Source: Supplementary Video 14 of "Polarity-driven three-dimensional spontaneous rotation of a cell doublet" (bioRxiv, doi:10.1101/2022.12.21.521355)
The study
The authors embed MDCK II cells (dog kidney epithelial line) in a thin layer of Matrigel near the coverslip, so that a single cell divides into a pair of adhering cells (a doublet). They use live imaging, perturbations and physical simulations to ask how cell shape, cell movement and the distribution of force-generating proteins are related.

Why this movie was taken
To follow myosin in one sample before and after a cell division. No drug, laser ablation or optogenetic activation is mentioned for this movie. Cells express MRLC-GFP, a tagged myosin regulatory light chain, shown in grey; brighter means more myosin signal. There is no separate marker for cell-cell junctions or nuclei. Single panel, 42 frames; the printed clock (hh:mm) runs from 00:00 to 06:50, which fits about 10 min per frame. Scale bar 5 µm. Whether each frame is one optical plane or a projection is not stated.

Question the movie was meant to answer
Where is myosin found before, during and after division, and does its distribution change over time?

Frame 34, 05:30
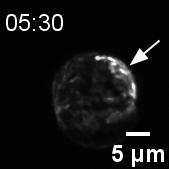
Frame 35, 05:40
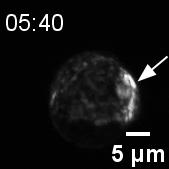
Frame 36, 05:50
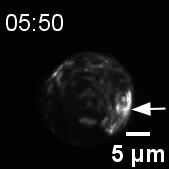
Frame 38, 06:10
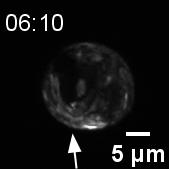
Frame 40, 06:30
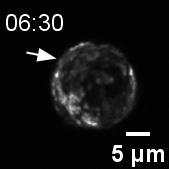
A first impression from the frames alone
Long-lived elongated myosin body near the pair's centre turns with the doublet. Seen: an isolated interior patch about 2-4 µm long is a faint streak at 05:30-05:40, clear and elongated at 05:50, and reorients with the pair at 06:00, 06:10 and 06:20. A patch in a similar place remains at 06:30-06:50, if it is the same structure. It outlives the rapidly remodelled surface myosin. Established knowledge: MDCK doublets in Matrigel form an apical membrane initiation site at the contact near the midbody, before a lumen opens. Inference: this could be an early apical site on the contact, so lumen formation may begin while the pair rotates, with an internal material landmark. Alternatives are a midbody-associated patch, perinuclear myosin, or cortex on the near surface if the image is a projection.

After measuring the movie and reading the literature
Internal myosin patch turns with rotating cell pair
In one rotating pair of dog-kidney cells, a small myosin patch could be followed in 16 of 16 frames (2.5 h) after the pair formed and kept roughly the same angle to the bright surface myosin in 12 of them; it may be the early lumen site, which this lab already knows forms and rotates in such pairs, but no marker in the movie tests that.

What cannot be settled comes first: the movie has one channel, no apical or junction marker and no z information, so whether this patch is an early lumen site is untested (0 of 1 doublet). An unseeded test of co-rotation supported the early frames 27-34 (p=0.033) but not the later windows (p=0.27-0.97).

When a single MDCK cell divides in Matrigel, the pair starts to rotate and often opens a lumen between its cells. The first reader saw an internal myosin body turning with such a pair and suggested an early apical site.

The patch is there in 9 of 9 claimed frames, about 3-4 µm long. By eye-seeded tracking it can be followed from frame 27, clock 04:20, giving 16 frames. Over 2.5 h the surface cluster turned 516° and the patch 522°. The patch led the cluster by 68-97° in 12 of 16 frames, then by 102-155°, and its long axis stayed within 36° of the cluster direction in 14 of 16. Seeding makes these statistics optimistic, and frames 40-42 may show other structures. Nor is the patch always central: it lies at about 0.7 of the radius in frames 32-36 and nearer the centre later.

I favour an apical patch on the contact, at about even odds. The support is indirect. The patch stays elongated near the centre, unlike a round surface patch. In one of four doublets in Video 7 a central myosin band lies on the turning E-cadherin contact, although the axes differ by a median of 29°. F-actin in Video 5 and podocalyxin in Video 1 mark comparable sites. The track starts 2 h 20 min after the furrow, and the same lab reports about 2 h for lumen nucleation at mid-contact. Against it, the patch is far off-centre for five frames and looks hollow in only two of 16. Surface cortex seen in projection is the main rival: overlapping outlines in frame 14 suggest a projection. A vacuolar apical compartment, midbody material and other interior bodies, as in Video 9, remain possible.

The source already says a lumen at the interface rotates with most doublets. For this movie it discusses only the cluster moving to the contact edge, and Ext. Fig. 8 stops at clock 05:10. What is left as new is small: an MRLC-labelled patch followed in one doublet. Its fixed angle to the cluster needs no mechanism beyond both turning with the same body. The authors' original z-stacks could show whether it lies on the contact; MRLC with podocalyxin and E-cadherin, followed until a lumen opens, would identify it.

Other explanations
(a) Surface cortical myosin seen through a projection, about 22%. For: overlapping cell outlines in frame 14 suggest a projection (inference); the patch is tangential and at about 0.7 R in frames 35-36. Against: elongation does not increase with distance from the centre (aspect 1.1-1.5 at 0.67 R in frames 32, 34, 35; 2.2 at 0.25 R in frame 38). An elongated cortical patch is not excluded.
(b) Vacuolar apical compartment (VAC) or apical endosome not yet at the contact, about 10%. For: off-centre, then nearer the centre; myosin-II subunits in VAC proximity proteomics. Against: elongated; no marker.
(c) Midbody material, about 5%. Against: 3-4 µm and broad; the post-division cluster was not linked to it.
(d) Perinuclear signal or other intracellular body, about 6%. SV9 has a diffuse grey body of about 4-5 µm beside the contact, so other interior signal exists.
(e) Different structures linked by eye, about 7% for the whole track; least likely for 35-38, a real possibility for 40-42.

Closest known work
Nearest: source preprint 10.1101/2022.12.21.521355 (opened): a lumen on the contact rotates with the doublet, by podocalyxin. Next: PMC12238380 (opened): MDCK lumens nucleate at mid-contact about 2 h after division, by E-cadherin/podocalyxin. LEFT AS NEW: only that an MRLC-labelled interior patch can be followed in one doublet with its angle to the surface cluster.
PMC13547361 (opened): VACs deliver apical surface to the AMIS in MDCK; changing Rho or myosin-II activity did not stop lumen formation; no rotation in the passages read.
PMC4822036 (opened): Rab35 and podocalyxin at cleavage site and AMIS; no rotation or myosin patch in the passages found.
PMC11609601 (opened): pre-apical patch at the two-cell stage; no rotation in the passages found.
PMC4976216 and PMC11550478: abstracts only. The 2024 journal version of the source and preprint 10.1101/2024.08.22.609097 on actomyosin cortices in organoids are cited in PMC12238380 and were not read.

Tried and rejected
Unseeded co-rotating averages: p=0.033 for frames 27-34, but 0.97, 0.70, 0.46 and 0.27 for 34-39, 35-39, 27-39 and 27-42. First half-maximum tracking picked neighbouring blobs in frames 31, 32 and 34; replaced by moment fits around the followed patch. Central spots near (93,100) in frames 31-32 do not follow the cluster angle. SV7 interior axis is noisy (median mismatch 29°), so it is weak replication. A link to the post-division cluster of frames 14-19 was not established. Exact consecutive repeats excluded.

